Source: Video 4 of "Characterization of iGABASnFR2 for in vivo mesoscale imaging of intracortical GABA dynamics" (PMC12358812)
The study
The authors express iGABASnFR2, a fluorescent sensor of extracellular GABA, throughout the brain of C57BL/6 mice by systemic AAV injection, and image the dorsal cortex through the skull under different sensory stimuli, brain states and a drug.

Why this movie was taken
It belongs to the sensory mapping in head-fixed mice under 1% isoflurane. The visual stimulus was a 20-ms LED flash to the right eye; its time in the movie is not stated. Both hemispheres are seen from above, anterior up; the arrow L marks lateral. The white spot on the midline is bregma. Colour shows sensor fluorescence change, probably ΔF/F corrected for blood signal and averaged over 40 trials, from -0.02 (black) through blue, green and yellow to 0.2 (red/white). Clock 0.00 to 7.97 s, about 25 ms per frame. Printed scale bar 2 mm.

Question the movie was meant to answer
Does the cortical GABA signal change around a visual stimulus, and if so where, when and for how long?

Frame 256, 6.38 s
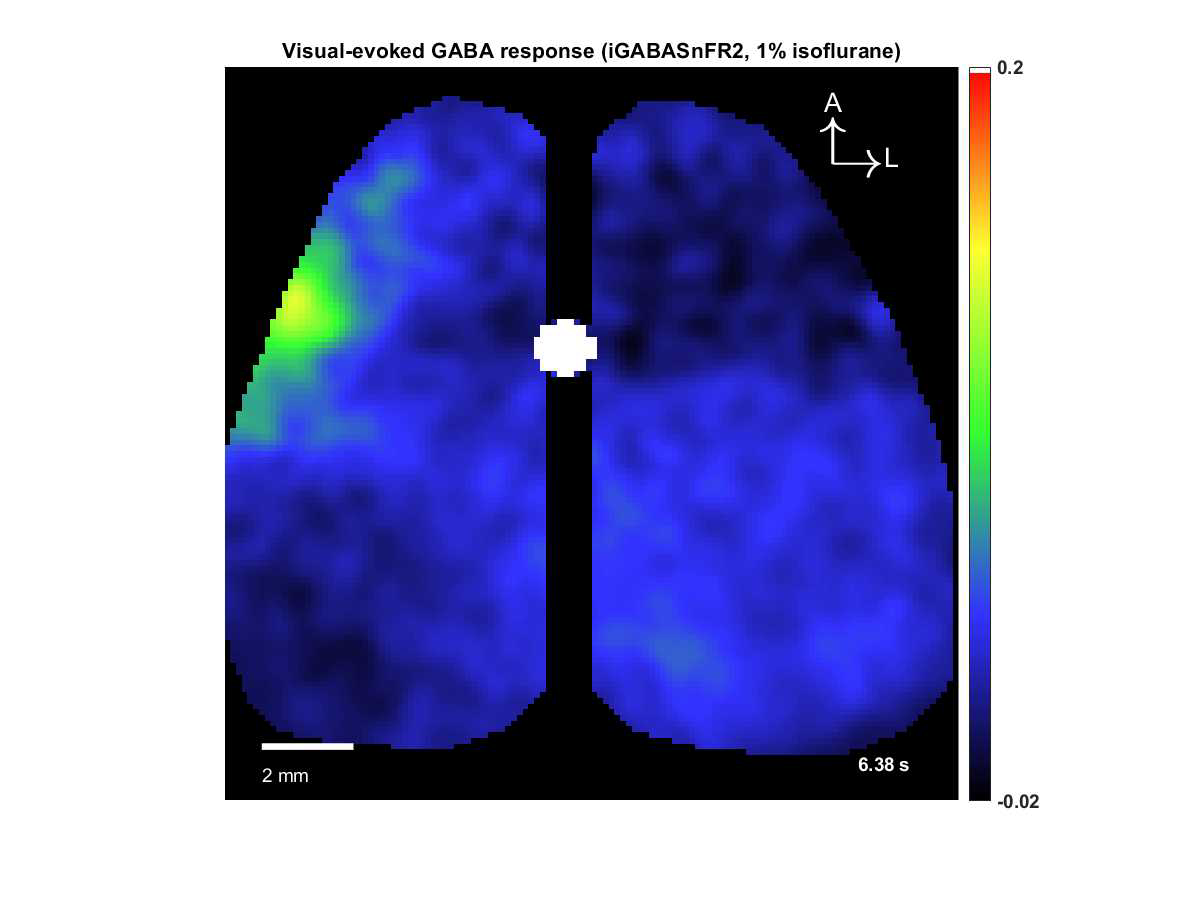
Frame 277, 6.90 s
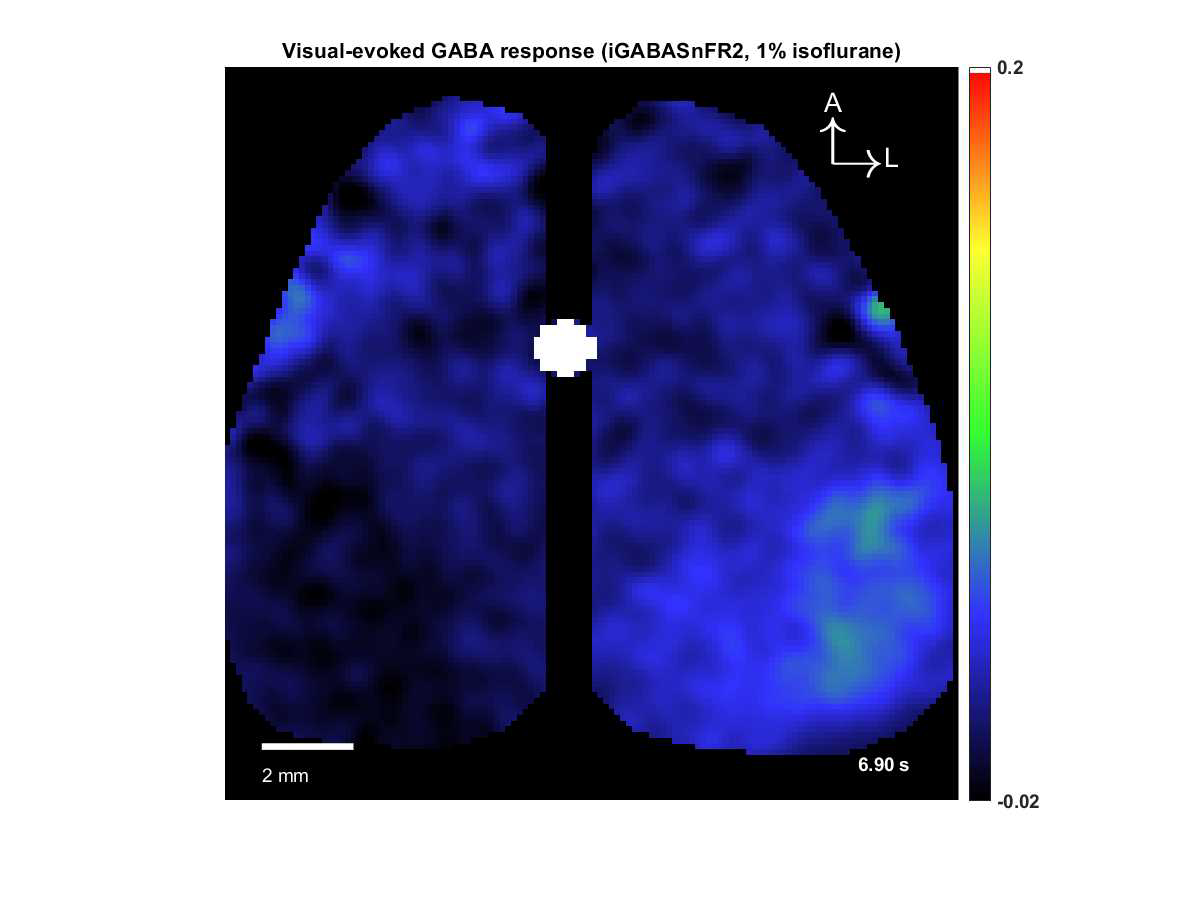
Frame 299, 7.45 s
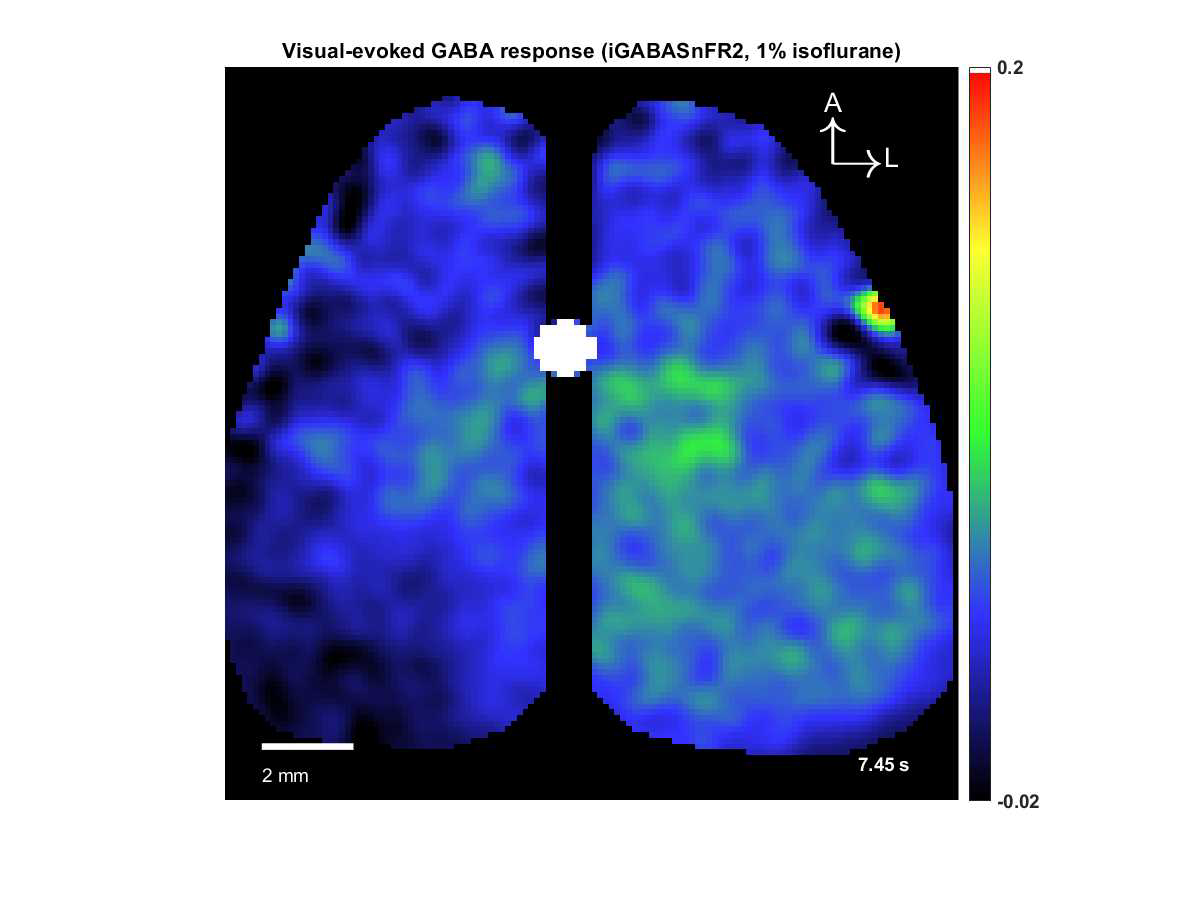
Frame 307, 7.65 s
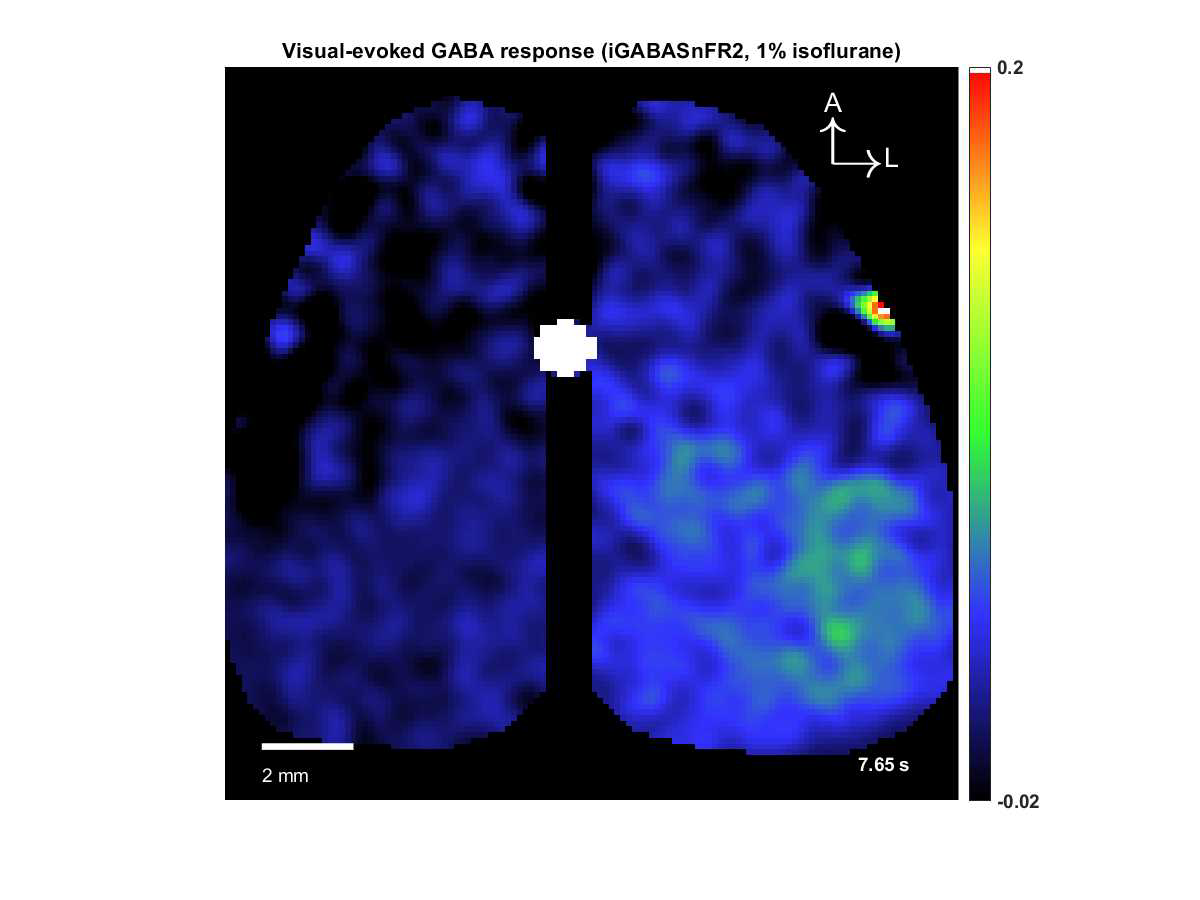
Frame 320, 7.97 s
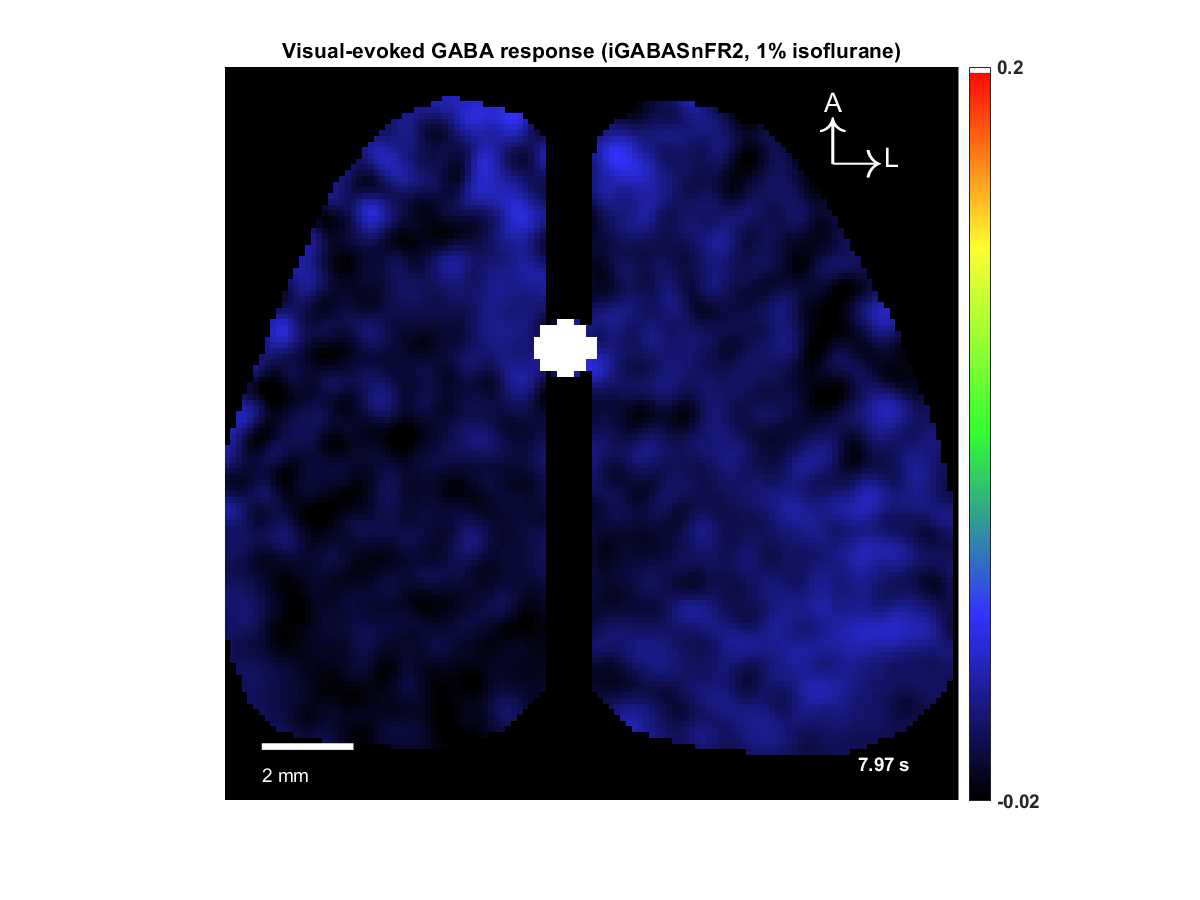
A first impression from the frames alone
After recovery, the stimulated hemisphere stays biased upward for over a second: a possible third phase of the response. Frames: from 6.38 to 7.72 s posterior cortex of the dominant hemisphere is higher than its mirror region in every sampled frame (6.38, 6.60, 6.83, 7.05, 7.28, 7.50, 7.65, 7.72 s), both during the surges and in the lows between them. The opposite side touches the floor at 7.05 and 7.28 s while the dominant side stays positive. Before the flash the posterior asymmetry was smaller and not sustained in this way. The notes treat the 6.65 and 7.5 s surges as separate spontaneous events, which does not explain a lateral bias that persists between them. Inference: pulse, undershoot and late overshoot may form a triphasic response, from a rebound of inhibitory tone, a blood-volume undershoot that unmasks fluorescence, or high-pass filter overshoot.

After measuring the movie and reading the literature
Late one-sided brightening after flash, cause untested
In one averaged movie of one visual experiment, the back of the brain side that answered a light flash stays slightly brighter than the other side about three to five seconds later, but similar one-sided drifts occur elsewhere in these movies, so leftover blood signal or drift is likelier than a third wave of GABA.

What could not be tested comes first: there is one visual movie, one average, and no trials, no-flash control or green channel for this window. The cause is therefore open.

A brief flash drives a GABA-sensor pulse in visual cortex, larger on one side. The first reader saw that side brighter again from 6.4 to 7.7 s. This is right. Posterior stronger-minus-weaker was +0.0035 (SD 0.0044) before the flash and +0.0384 late, positive in every frame. About three quarters is a rise on the stronger side. All 8 posterior tiles agree, and the bias fades towards the front. The two surges are mostly bilateral and ride on it, so the reader was right that they do not explain it.

But a lasting one-sided offset is not special in these recordings. In the hindlimb movie 3 of 22 tiles show one of similar relative size in the same window, in both directions; lateral frontal cortex in the visual movie shows a larger opposite one near 5.4 s. Drift or vessel signal is a serious rival (about 35%).

The reading I prefer, narrowly, is a blood residue on the responding side (about 42%). Between pulse and late phase that side is dark, and the dark and late maps in posterior cortex are near opposites (r=-0.87). A blood-volume undershoot at 2-4 s after a brief stimulus is known, the correction is one green-channel regression, and the signal is only about 0.04%. Against this, over the whole hemisphere the late map matches the evoked map better (r=0.73 against -0.62), which suits any response-linked source.

Filtering alone reached at most half the size in simulation (FFT 0.009, causal fourth-order 0.021, observed 0.041); the filter's order and direction are not given.

The other movies show no posterior bias (0 of 3). Scaled to their smaller responses, about 0.010 was expected at the whisker and forelimb foci, and 0.002 and -0.005 were found: weak evidence against a general third phase.

The paper neither describes nor plots this; its visual and cpSFGFP traces stop 1 s after the flash. Late V1 responses to flashes are known in awake mice, ending at about 2 s in one study and lasting seconds in another.

Verdict: observation confirmed in 1 of 1 visual movie; a triphasic GABA response is untested and unlikely (about 10%). Plotting the green channel and cpSFGFP visual trials to 8 s, with errors over trials, would decide it.

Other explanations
1. Slow drift, vasomotion or vessel/edge signal unrelated to the flash (about 35%). Not separable without trials. For: one-signed late asymmetries of similar relative size in 3 of 22 hindlimb tiles, and a larger opposite one in lateral frontal cortex of this same movie; F0 is set before the flash and fine texture rises to both ends of the record (0.0070, 0.0039, 0.0071); a fixed texture recurs early and late (r=0.52); edge spot reaches 0.085. Against: 8 of 8 posterior tiles agree and grade towards the responding cortex; texture does not follow the difference (r=-0.21).

2. Filter overshoot alone (about 8%). 44 high-pass variants on the observed pulse: zero-phase Butterworth/Chebyshev at most +0.0034, FFT at most +0.0094, causal 4th-order at 0.1 Hz +0.0185 to +0.0208, against 0.041 observed. Filter order and direction are not stated; the pulse was already filtered and the undershoot is clipped, so a contribution stays possible.

3. A true third GABA phase or sustained neural after-response (about 10%). For: side and place match the response; flash-evoked late V1 activity is known in awake mice. Against: 0 of 3 other modalities; one study's late phase is 0.4-2 s, while here the cortex is dark at 3.9-5.4 s; fast sensor.

4. Spontaneous surges larger on one side (about 5%). Against: bias persists in the lows between them.

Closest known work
Nearest: PMC12604857 (opened passages): 0.1-s whisker stimulus, blood-volume undershoot at 2-4 s. Same: brief stimulus, contralateral, late opposite phase. Differs: haemoglobin, barrel cortex, not anaesthetised. Left as new if the blood reading holds: only that it would show in corrected GABA-sensor visual data under isoflurane.
PMC4537103 (opened passages): 17-50 ms grating flash, early and late (0.4-2 s) V1 response in awake mice. Same: brief flash, two phases. Differs: earlier, voltage, awake.
PMC5429040 (opened passages): plain flash, late depolarisation and LFP power for seconds, awake. Left as new for the GABA reading: GABA, isoflurane, after a dark gap.
PMC12119086 (opened passages): GFP signals to visual stimuli can rival sensor signals; awake, no late side bias in the parts read.
PMC13735383 (opened passages): GABA clearance takes hundreds of ms in slices; predicts no rise 3 s later.
PMC11002944 (opened passages): microstimulation, activation then depression; different stimulus.
PMC12999171 (opened passages): sensor decay about 73 ms in culture.

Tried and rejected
FFT wrap-around: visual frames 1 and 320 r=-0.14 against lag-1 r=0.97, rejected for this movie; forelimb gives 0.50, so not excluded there.
Hemisphere gain during surges: late slope 0.70, offset 0.037, difference does not follow sum, rejected.
Fixed side bias: absent before the flash and in 3 of 3 other movies' posterior box, rejected.
Floor clipping making the bias: it clips the lower side, so shrinks it, rejected.
Edge spot as source: outside the box, r=0.33, rejected as direct source.
Filter alone: half the size at best, unlikely.
Uniqueness of a sustained late asymmetry: tested by tiles and not supported; I lowered the stimulus-linked readings accordingly.

